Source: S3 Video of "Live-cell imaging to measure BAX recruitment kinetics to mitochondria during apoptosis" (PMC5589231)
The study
The authors express fluorescently tagged BAX, a pro-apoptotic BCL2-family protein, in cultured human cells, induce apoptosis with staurosporine, and follow the tagged proteins over time by spinning disk confocal microscopy with a 100X objective.

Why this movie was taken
It follows two tagged proteins in the same cell, a D407 cell (human retinal pigment epithelial line) treated with 1 µM staurosporine. Red is mCherry-BAX; green is cytochrome c-GFP. In healthy cells BAX is mainly cytosolic and cytochrome c-GFP is in mitochondria. Layout: (a) large merged view; (b) small insets at right with the separate channels, green above and red below. Cells in these experiments also carried a blue mitochondrial marker (mito-BFP), which is not evident in the sample frames. Each time point is a z-stack (20–25 sections, 0.22 µm apart), taken once per minute; the movie is formatted at 7 time points per second, so the file may repeat frames. No clock or scale bar is seen in the sample frames, and the time since drug addition is not given.

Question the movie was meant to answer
Do the distributions of mCherry-BAX and cytochrome c-GFP change after staurosporine and, if so, how and when relative to each other?

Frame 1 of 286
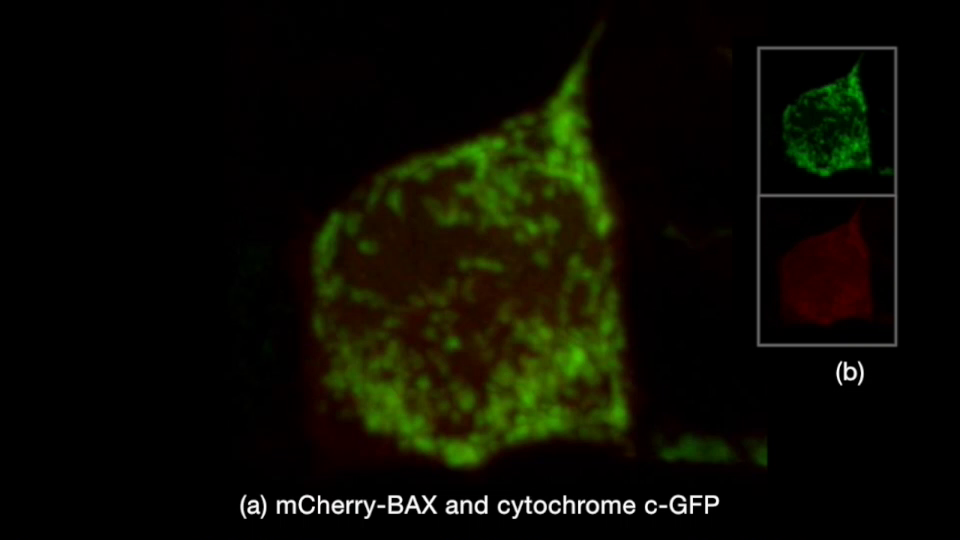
This retinal pigment epithelial cell still holds its death machinery in two separate compartments. Cytochrome c normally sits between the inner and outer mitochondrial membranes, carrying electrons from complex III to complex IV. BAX normally stays mostly soluble, because BCL2-family survival proteins such as BCL-XL shuttle it back off the mitochondrial surface. Staurosporine, a broad kinase inhibitor, is known to tip this balance: BAX inserts into the outer membrane, oligomerises and opens it, and escaping cytochrome c assembles the apoptosome with APAF1, which activates caspases. The movie asks when each protein moves relative to the other.

Here the outer membranes appear intact. Cytochrome c-GFP is confined to short rods and dots, packed toward the cell edge and into the tapering process, with little signal between them; the sparser central area is probably the nucleus. mCherry-BAX is faint and diffuse throughout the cell, apparently including the nuclear area, with no clear puncta, so no large BAX clusters have formed, although a small membrane-bound pool could be hidden. The mitochondria are mostly short rather than a long network, which may be early drug-induced fission or simply this cell's normal state. The cell body is still spread and unblebbed, so the drug has not yet visibly committed it to death.

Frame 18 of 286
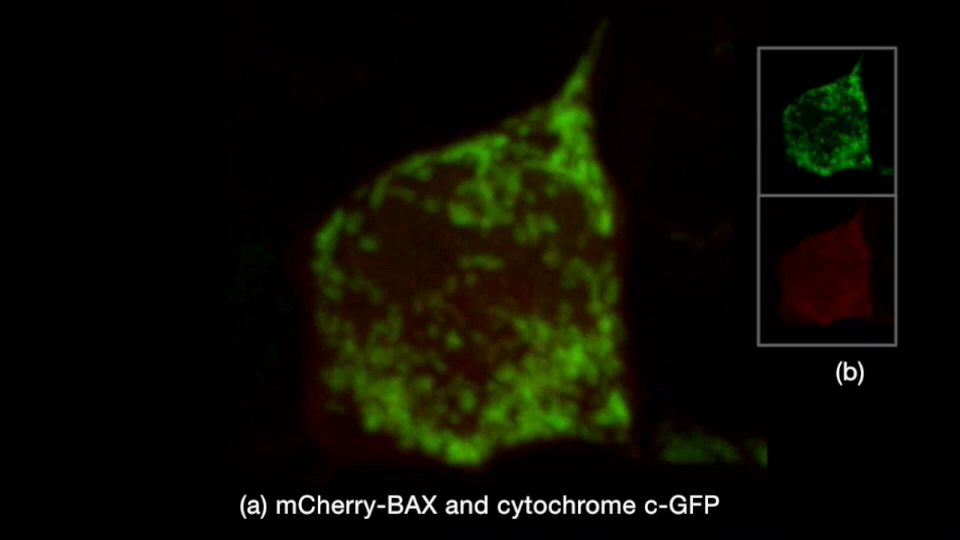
The cell is still in the lag before outer-membrane permeabilisation: over what is probably only about four minutes (neighbouring frames look repeated), its mitochondria move but keep their cytochrome c. Cytochrome c-GFP stays in sharp rods and dots, with no rise in signal between them or over the probable nuclear area. Because release from a given mitochondrion is typically complete within minutes, and the freed protein would spread through the cytosol and nucleus, a substantial release should already show as haze.

mCherry-BAX likewise remains diffuse, without puncta. Staurosporine's upstream signals, such as BH3-only protein activation, may be building, but neither reporter would show that.

The mitochondria themselves shuffle: one central rod tilts and then swings back, and those beside the tapering process and at the opposite corner regroup into tighter clumps. This probably reflects ordinary motor transport and tethering, though some apparent change may be movement in depth. They look no consistently shorter, so there is no clear drug-driven fission yet.

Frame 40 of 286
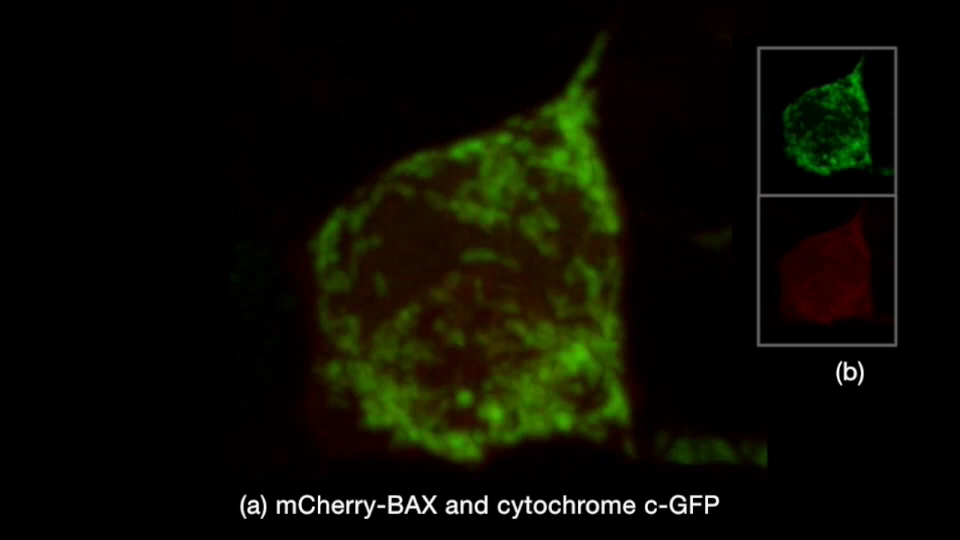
The cell is still in the pre-permeabilisation lag after probably about five more minutes. Its mitochondria keep their cytochrome c and are being remodelled rather than emptied. Cytochrome c-GFP remains in discrete bodies, and the probable nuclear area gains no haze. mCherry-BAX is still diffuse without puncta, so neither protein has visibly moved first.

Many mitochondria now look longer and more joined up: by the end, dots along the cell's flank and below the nucleus read as curved threads, and the central rod bows and extends at one end. This could be fusion, or rods turning into the focal plane. Either way it argues against drug-driven fragmentation so far, weakening the first note's suggestion of early fission.

Near the cell's lower margin, a few mitochondria become compact, bright, rounded bodies that persist from about mid-interval. They may be swollen or curled mitochondria, or rods seen end-on; their bright cytochrome c-GFP suggests that they have not released it.

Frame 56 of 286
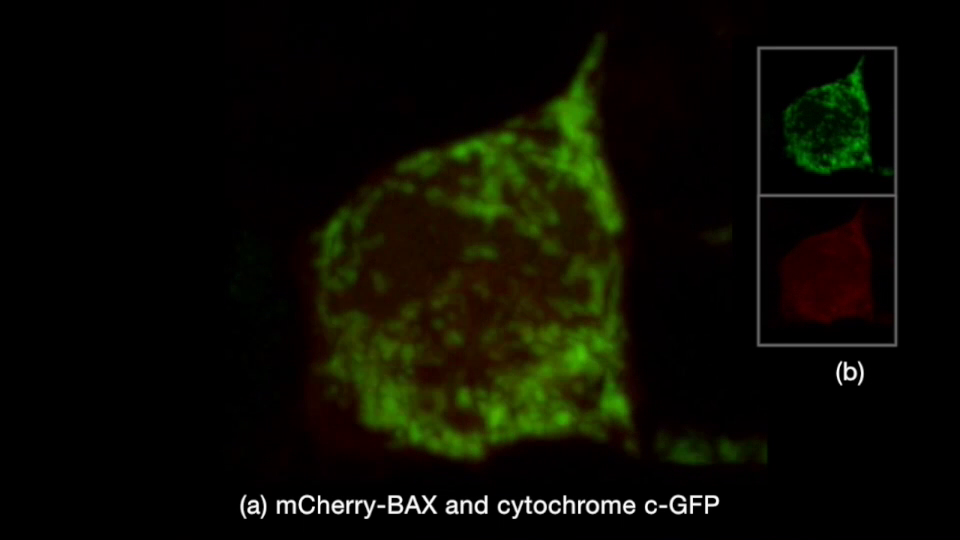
The cell remains in the pre-permeabilisation lag over probably about three more minutes: both proteins keep their compartments while the mitochondria rearrange. Cytochrome c-GFP still marks separate rods and threads, and the probable nuclear area stays free of added haze. mCherry-BAX remains diffuse, so there is still no visible order between the two. A few BAX molecules could already be inserting into outer membranes without forming a visible cluster.

At least three of the compact mitochondria near the lower margin persist as bright bodies at nearly the same places, although their neighbours crowd round them and their outlines vary a little. Bodies that stay put for several minutes are less likely to be rods caught briefly end-on; stably curled or swollen mitochondria, or rods held upright, fit better. Their bright cytochrome c-GFP says their outer membranes are still closed.

Remodelling elsewhere is mixed. Mitochondria along the flank join or align into a bent thread, while the central rod looks shorter and those just below the nucleus read more as dots, so neither net fusion nor fission is established.

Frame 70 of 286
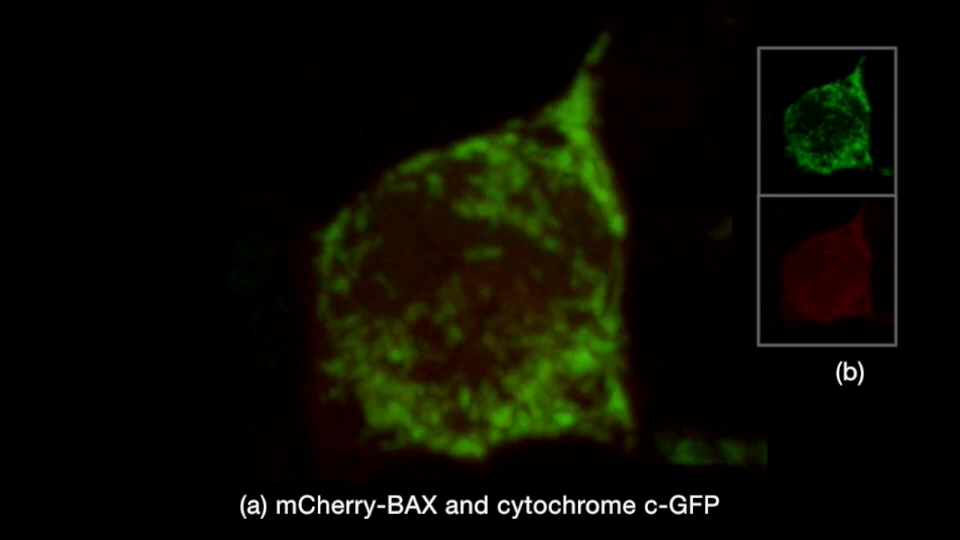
The cell is still in the pre-permeabilisation lag after probably three to four more minutes, and its mitochondria keep redistributing without losing cytochrome c. Just below the probable nuclear area, scattered cytochrome c-GFP dots thin out and the dark gaps between them widen, while the mass nearer the margin stays bright. Emptying of those few mitochondria should leave some haze, though a very small release could be diluted beyond detection. Because none appears, they have more likely moved sideways or in depth.

In the tapering process, a rod near the tip becomes more clearly separated from the cluster at its base, where a clear space also opens. This fits transport or a local break in a thread. The central rod tilts, levels and briefly looks beaded, but does not divide.

mCherry-BAX stays diffuse. A faint warmer patch in the cell's centre lasts through much of the interval, but has no punctate form and was partly present before, so it is not evidence of BAX clustering on mitochondria.

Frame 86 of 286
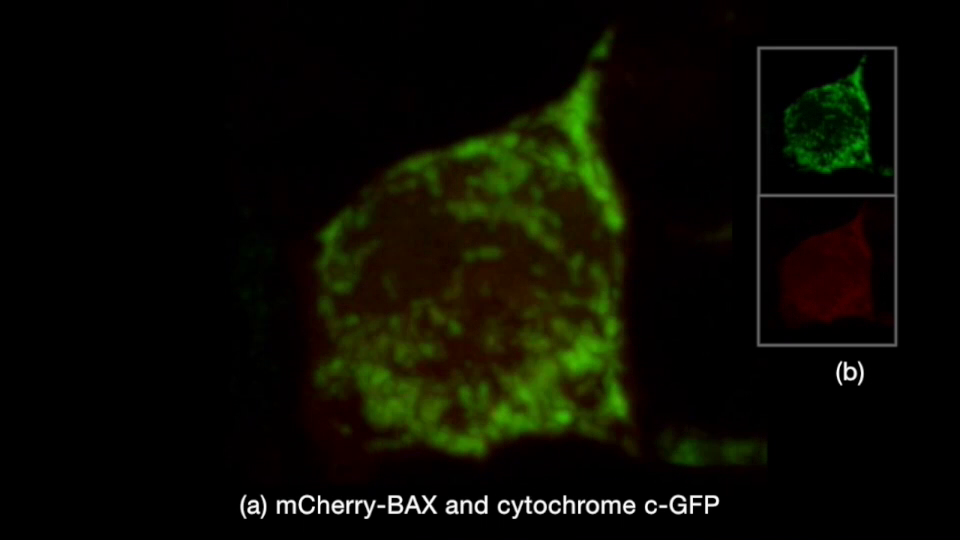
The cell is still in the pre-permeabilisation lag after probably about four more minutes: its mitochondria keep cytochrome c while their local arrangement keeps changing. Cytochrome c-GFP remains in sharply bounded bodies, and the probable nuclear area gains no haze. mCherry-BAX stays diffuse without puncta, and the faint central patch has not sharpened, so neither protein has visibly moved first.

Along the flank facing away from the sparse area, a branched or hooked group of mitochondria resolves by the end into separate short rods and dots, which could be local fission or parts tilting out of focus. Below the nucleus, a short thread breaks up into dots, then dots and threads realign into a bent line. This back-and-forth fits ongoing motility and remodelling better than the lasting, cell-wide fragmentation often seen around BAX activation.

Near the lower corner, a rounded mitochondria-free space becomes clearer. It could be a vacuole or simply a gap left as mitochondria move aside; its bright surroundings argue against local cytochrome c release.

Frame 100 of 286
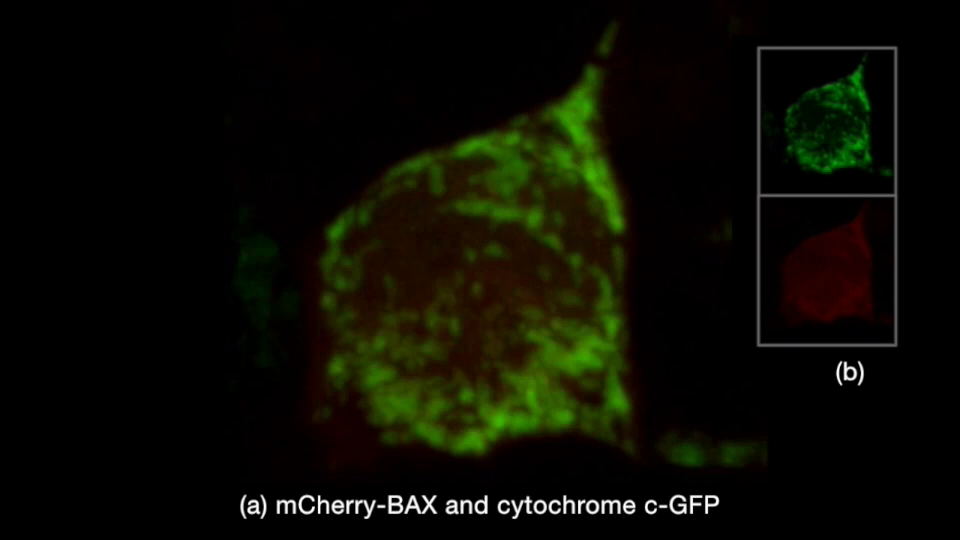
The cell is still in the pre-permeabilisation lag after probably three to four more minutes, but one mitochondrion now appears to divide. The central rod, whole at the start, soon resolves into a small dot and a shorter piece that stay apart to the end. This is better evidence for fission than the earlier beading, although a thin bridge or a bend out of focus could still join them. Both pieces keep cytochrome c-GFP, so division here has not visibly brought release. A single split could be routine DRP1-driven turnover, since the long thread above it stays continuous.

In the tapering process, the tip mitochondrion draws further from those at the base, consistent with outward transport. The rounded space near the lower corner partly fills in, favouring a passing gap between mitochondria over a vacuole.

mCherry-BAX remains diffuse without puncta, its faint central patch no sharper, and the probable nuclear area gains no cytochrome c-GFP haze. Neither protein has visibly moved first.

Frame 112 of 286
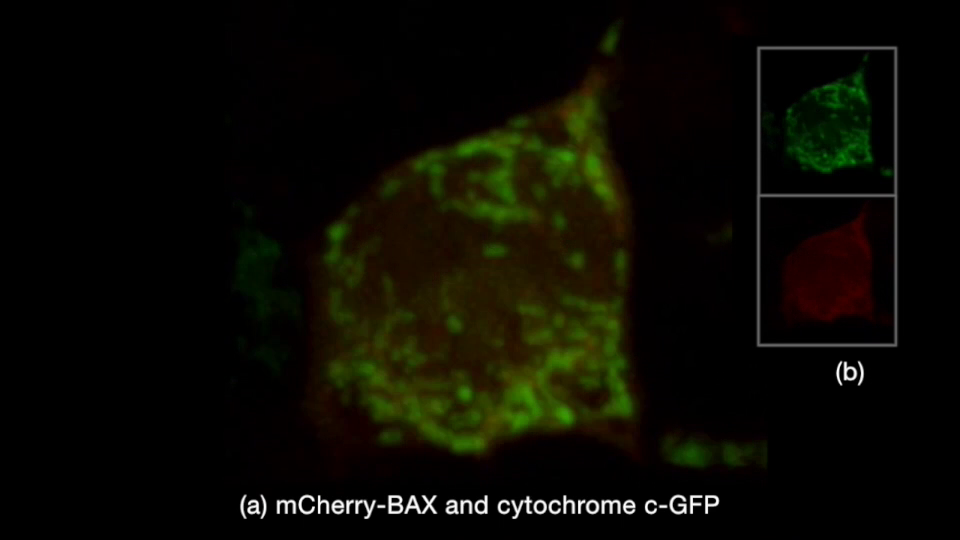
Cytochrome c release has probably begun in part of the mitochondrial population. Late in the interval, within roughly a minute or two, cytochrome c-GFP drops sharply at the base of the tapering process and along the adjoining flank, and weakens in the lower mass. A faint diffuse haze appears around and below the nucleus, as expected if freed protein spreads into the cytosol. Other mitochondria, including the long thread and the central rod, keep clear signal, so release looks partial and uneven. A focal shift could contribute, since the arrangement also changes abruptly, but the neighbouring cell's mitochondria do not dim similarly.

mCherry-BAX stands out more where cytochrome c-GFP is lost, especially at the process base, yet forms no distinct puncta. This may be early membrane recruitment or simply soluble BAX unmasked. Release thus seems to precede visible BAX clustering; in other cells, small oligomers, below detection here, can permeabilise the outer membrane.

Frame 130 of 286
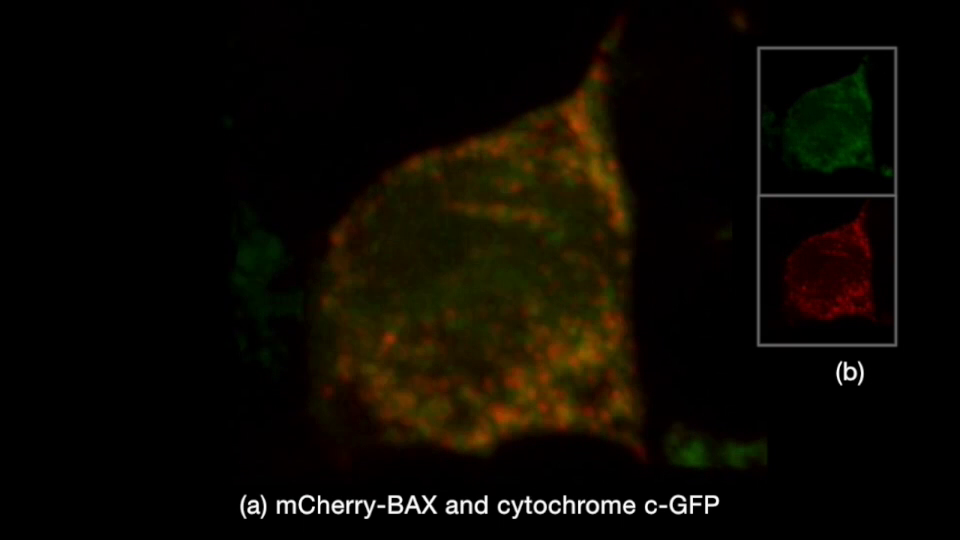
The cell has now undergone outer-membrane permeabilisation almost throughout. Between consecutive time points, probably a minute apart, most mitochondria lose their cytochrome c-GFP and a diffuse haze fills the cytosol around and below the nucleus. A few dots hold out, then fade by the next time point or so. The probable nucleus lags: its cytochrome c-GFP is about a third of the perinuclear level at first and roughly half by the end, as expected if the tagged protein passes only slowly through nuclear pores. The neighbouring cells keep their mitochondrial signal, so this is release, not bleaching or focal drift.

mCherry-BAX moves from cytosol to mitochondria in the same few minutes. It first faintly outlines the long thread as that thread empties, then turns granular and forms bright puncta while the nuclear area darkens. Visible clusters thus mature after most release, as in related live imaging, where release coincides with the start of BAX recruitment and precedes large oligomers (PMC8141144). Untagged BAX or BAK could also open the first pores unseen; BAK foci form before BAX foci in other cells (PMC8901441).

The cell is still spread and unblebbed, so caspase-driven collapse is not yet visible.

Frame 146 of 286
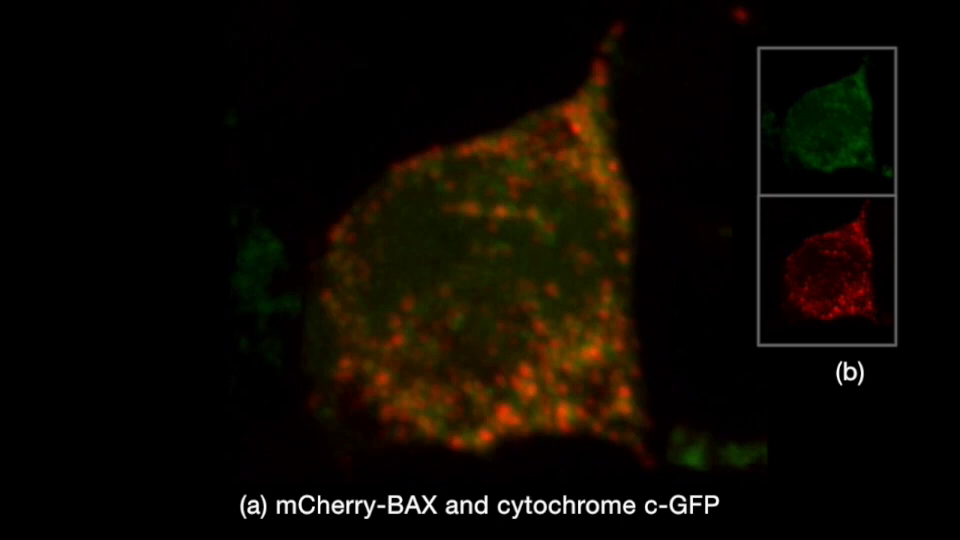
The cell is now in the BAX-clustering phase: over probably about three more minutes, mCherry-BAX keeps accumulating at mitochondria after most cytochrome c has gone. Its fine grains become larger, brighter puncta, step by step, and more of them stand out (about 90 rising to nearly 120), while the probable nucleus loses diffuse BAX. This suggests that soluble BAX is being drawn into many growing assemblies at once, with little sign that merging is reducing their number.

The long thread shows this best: its nearly continuous BAX outline resolves into a row of separate foci. They could be clusters on an intact tubule or mark breaks between fragments; BAX foci often sit at fission sites in other cells, but the matrix marker needed to tell is not visible here.

Freed cytochrome c-GFP is still equilibrating: it falls slightly in the perinuclear cytosol while it keeps rising in the probable nucleus. Weak signal stays along the thread, either incomplete release or residual binding. BAX growth without another release step supports large clusters being a later stage than pore opening. The cell still has not blebbed.

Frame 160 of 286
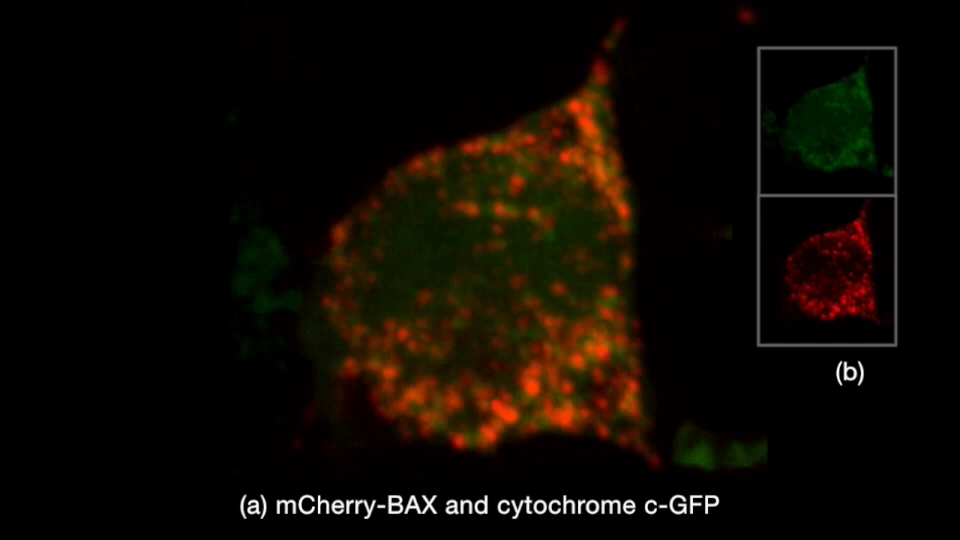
The cell is still concentrating its remaining soluble BAX into mitochondrial clusters, at about the same pace as in the minutes after release. Over probably three to four more minutes, mCherry-BAX puncta brighten and multiply. The probable nuclear area loses most of its remaining BAX signal as its cytochrome c-GFP rises until it nearly matches the perinuclear cytosol, some eleven minutes after the main release. These opposite changes fit BAX draining from a shared nuclear and cytosolic pool while freed cytochrome c, still soluble, diffuses slowly into the nucleus.

The three main foci on the long thread hardly shift and stay separate, so growth in place by recruitment looks more important there than merging. Near the lower margin, one large focus becomes two-lobed and then elongated, which could be neighbouring clusters coming together or clusters on adjoining mitochondria.

Weak cytochrome c-GFP persists between the thread's foci, which favours clusters spaced along one tubule over separate fragments, though without the matrix marker this is not settled. The cell remains spread and unblebbed, so the caspase-driven collapse expected downstream is still not visible.

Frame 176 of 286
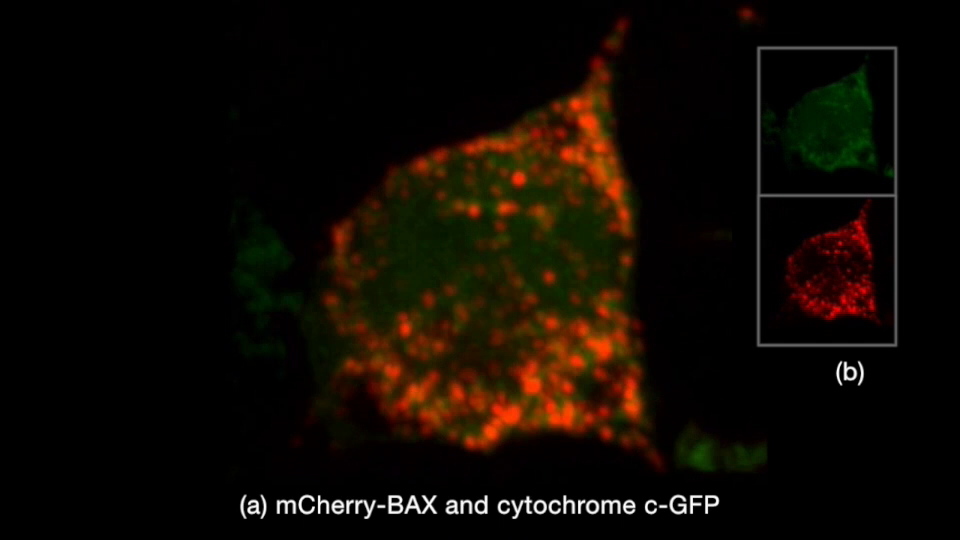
The cell's BAX clusters keep growing, with little sign of a new release step, and recruitment begins to slow towards the end. Over probably about three more minutes, mCherry-BAX gathers into rounder, more sharply separated puncta, including the isolated focus just above the long thread, and the typical cluster brightens by roughly a tenth. The probable nuclear area now holds little BAX, so the soluble pool is probably running down; compaction within clusters could also sharpen them.

Growth is uneven. On the long thread, the middle focus brightens and lengthens while the one at its far end becomes fainter and more diffuse. BAX could be redistributing along the membrane, but the far end tilting out of focus is just as plausible. Near the lower margin, the elongated focus becomes an irregular clump with its neighbours, consistent with clusters or their mitochondria crowding together, though fusion is not shown.

Cytochrome c-GFP remains diffuse, including over the probable nucleus, with weak residual signal near mitochondria. The cell keeps its spread outline without blebs, so released cytochrome c has not yet led to visible caspase-driven collapse.

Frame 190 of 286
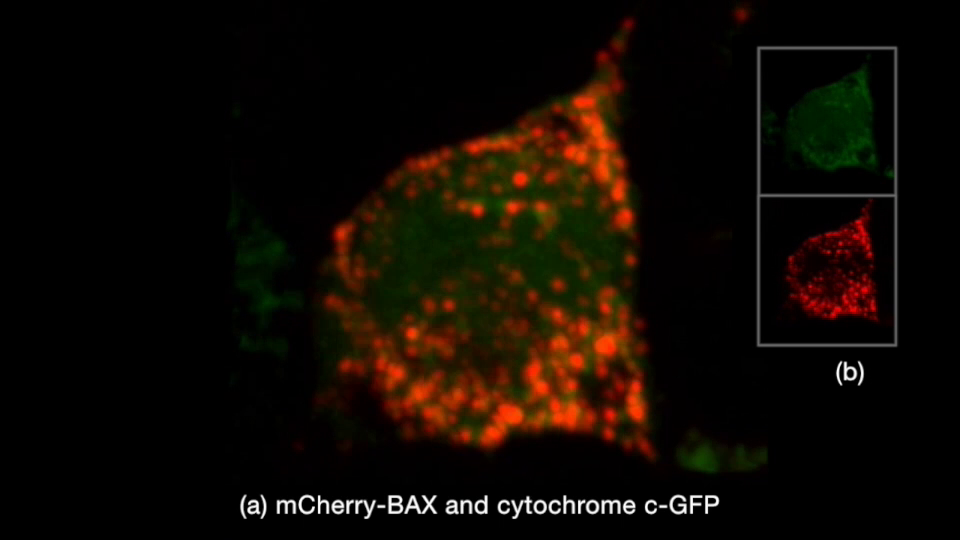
The cell is in a late, slow phase of BAX clustering: over probably about three more minutes, its existing mCherry-BAX puncta become slightly larger and clearer, with no new burst of recruitment. On the flank beside the lower mass, a loose group gathers into one large, compact body, briefly looking two-lobed on the way. This could be neighbouring clusters coalescing, or mitochondria crowding closer than the microscope can resolve.

The far-end focus on the long thread sharpens again, so its earlier fading was more likely a tilt out of focus than BAX redistribution. A thin cytochrome c-GFP line now shows more clearly between the thread's foci, strengthening the case for separate BAX clusters on one tubule that retains some cytochrome c.

Elsewhere, cytochrome c-GFP stays diffuse, including over the probable nucleus, showing no recapture by mitochondria. The cell remains spread and unblebbed, so caspase-driven collapse still lags well behind permeabilisation.

